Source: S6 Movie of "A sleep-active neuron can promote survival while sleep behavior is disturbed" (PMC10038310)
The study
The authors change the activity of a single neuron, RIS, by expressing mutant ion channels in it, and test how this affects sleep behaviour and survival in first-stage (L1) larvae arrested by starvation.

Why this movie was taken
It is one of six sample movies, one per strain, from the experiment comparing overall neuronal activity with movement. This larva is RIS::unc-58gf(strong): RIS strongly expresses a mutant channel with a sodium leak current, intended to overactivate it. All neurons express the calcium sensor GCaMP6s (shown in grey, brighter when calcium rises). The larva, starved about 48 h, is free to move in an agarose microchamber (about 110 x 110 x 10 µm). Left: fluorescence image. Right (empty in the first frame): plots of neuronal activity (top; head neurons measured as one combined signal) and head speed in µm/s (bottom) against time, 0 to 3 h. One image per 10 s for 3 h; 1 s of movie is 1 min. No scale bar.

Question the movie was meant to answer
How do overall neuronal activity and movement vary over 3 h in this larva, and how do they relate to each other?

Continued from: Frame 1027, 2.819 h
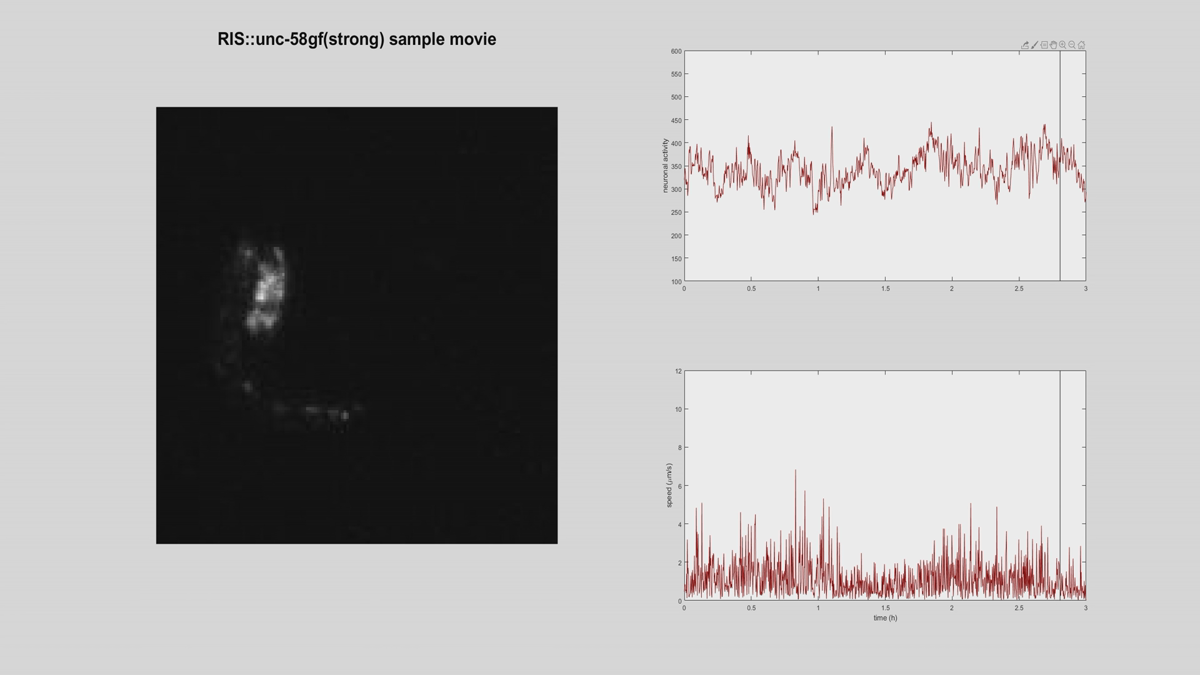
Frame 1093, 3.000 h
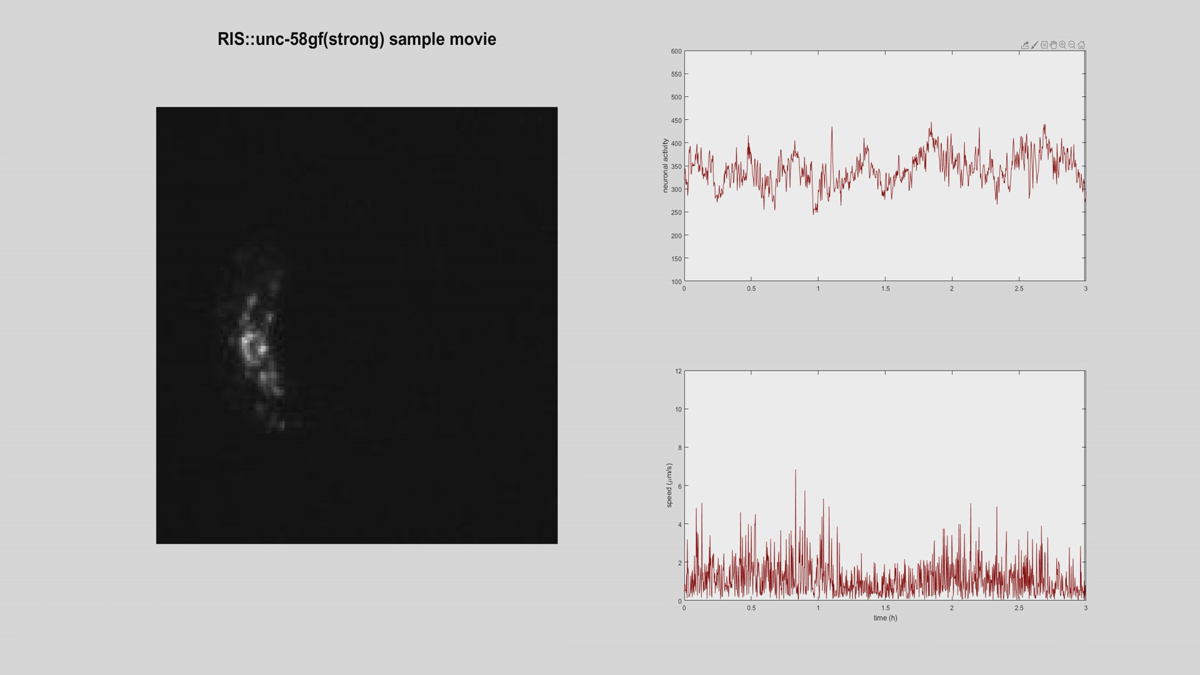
The larva's motor circuits make slow shuttles along its hooked path as the activity of its head neurons falls. The head advances down the inner side while the tail draws in, backs up around 2.88–2.92 h with the tail pushed out, then advances again. Near 2.94–2.95 h it barely moves for about a minute, one of the quietest moments of the recording, before shifting again. Head speed mostly stays below 2 µm/s, with two brief bursts near 3 µm/s.

Head calcium slides from roughly 350–400 to about 270, and the head neurons look dimmer, although head roll may contribute. Falling calcium with weak movement could precede a sleep bout, but the larva is still moving when recording ends.

Across 3 h, calcium varies between about 245 and 445 and speed waxes and wanes, sometimes together but often apart, with no clear sustained sleep. RIS may still be tonically depolarized: a constant leak probably blunts the timed activation that starts sleep, rather than silencing its output altogether. Showing that would need RIS-specific calcium imaging and control larvae.

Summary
In *C. elegans*, head circuits select forward or backward crawling, and ventral cord motor neurons carry it out. In other work, RIS depolarizes at sleep onset and releases inhibitory signals, notably FLP-11, that quiet neurons and stop movement; starved wild-type L1 larvae slept about a third of the time (PMC6264389). This starved larva's RIS carries a sodium leak, yet the larva shows no sustained sleep: no two-minute stretch is still.

Its motor circuits shuttle it forward and back along loops from the start to about 1.15 h, including long reversals that carry it nearly once around its own loop; head speed peaks near 6.8 µm/s at about 0.83 h, during a fast reversal. From about 1.15 to 1.75 h the larva stays hooked and makes small back-and-forth moves, mostly below 2 µm/s. Vigorous crawling returns by about 1.9 h, as head calcium crests near 445, and persists to about 2.7 h. Movement then slows, and calcium falls to about 270 by 3 h. Head calcium otherwise fluctuates around 300–400. Probably the constant leak blunts RIS's timed activation at sleep onset; RIS itself is not resolved.

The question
Answered for this larva, not for the cause. Overall head neuron activity and movement both vary, but they are almost uncoupled: averaged over 3–5 minutes, head brightness and head movement correlate at only about 0.1. They rise together near 0.48, 0.83 and 1.85–2.05 h. They fall together for about a minute near 0.97 h, where calcium is lowest (about 245). They separate near 2.33 h, where calcium dips during a speed peak, and near 1.35 h, where it reaches about 410 while movement is weak. No lasting stillness accompanies low calcium. The same measurement gives about 0.9 in the paper's sample wild-type larva, whose head calcium collapses whenever it stops, and nearly as much in the weak-leak larva. Head curl, roll and focus affect the sum, and one larva per strain cannot show that the leak caused this.

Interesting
1. This larva resembles the sample larva whose RIS expresses an activated potassium channel, probably silencing it: both keep moving, keep head calcium well above the wild-type sleep floor and show a correlation of about 0.1. Tight coupling may therefore come mainly from switching between sleep and wake, and a strong leak may abolish timed sleep much as silencing RIS does. Moderate confidence for the resemblance, low for the mechanism. Test with RIS calcium imaging and many larvae of each strain.

2. A tail neuron stays about threefold brighter for most of 1.42–1.55 h, while summed head calcium falls, and brightens again for a minute or two near 1.70 h. It is bright in both advances and retreats, so backing or a brief defecation spike explains it poorly. Low to moderate confidence, since posture adds some of the change. Test with faster volumetric imaging, a calcium-insensitive reference and a cell-identity marker.

3. The larva moves weakly from about 1.15 to 1.75 h, with about half its usual displacement, while head calcium stays near its average and even rises, suggesting quiet wakefulness rather than sleep. RIS's leak might brake locomotion without silencing the network, since RIS can slow or stop awake worms in other work (PMC6736843). The slow state is clear; RIS's role is a guess. Test arousal with a mild stimulus, image RIS, and compare *flp-11* mutants carrying the leak.

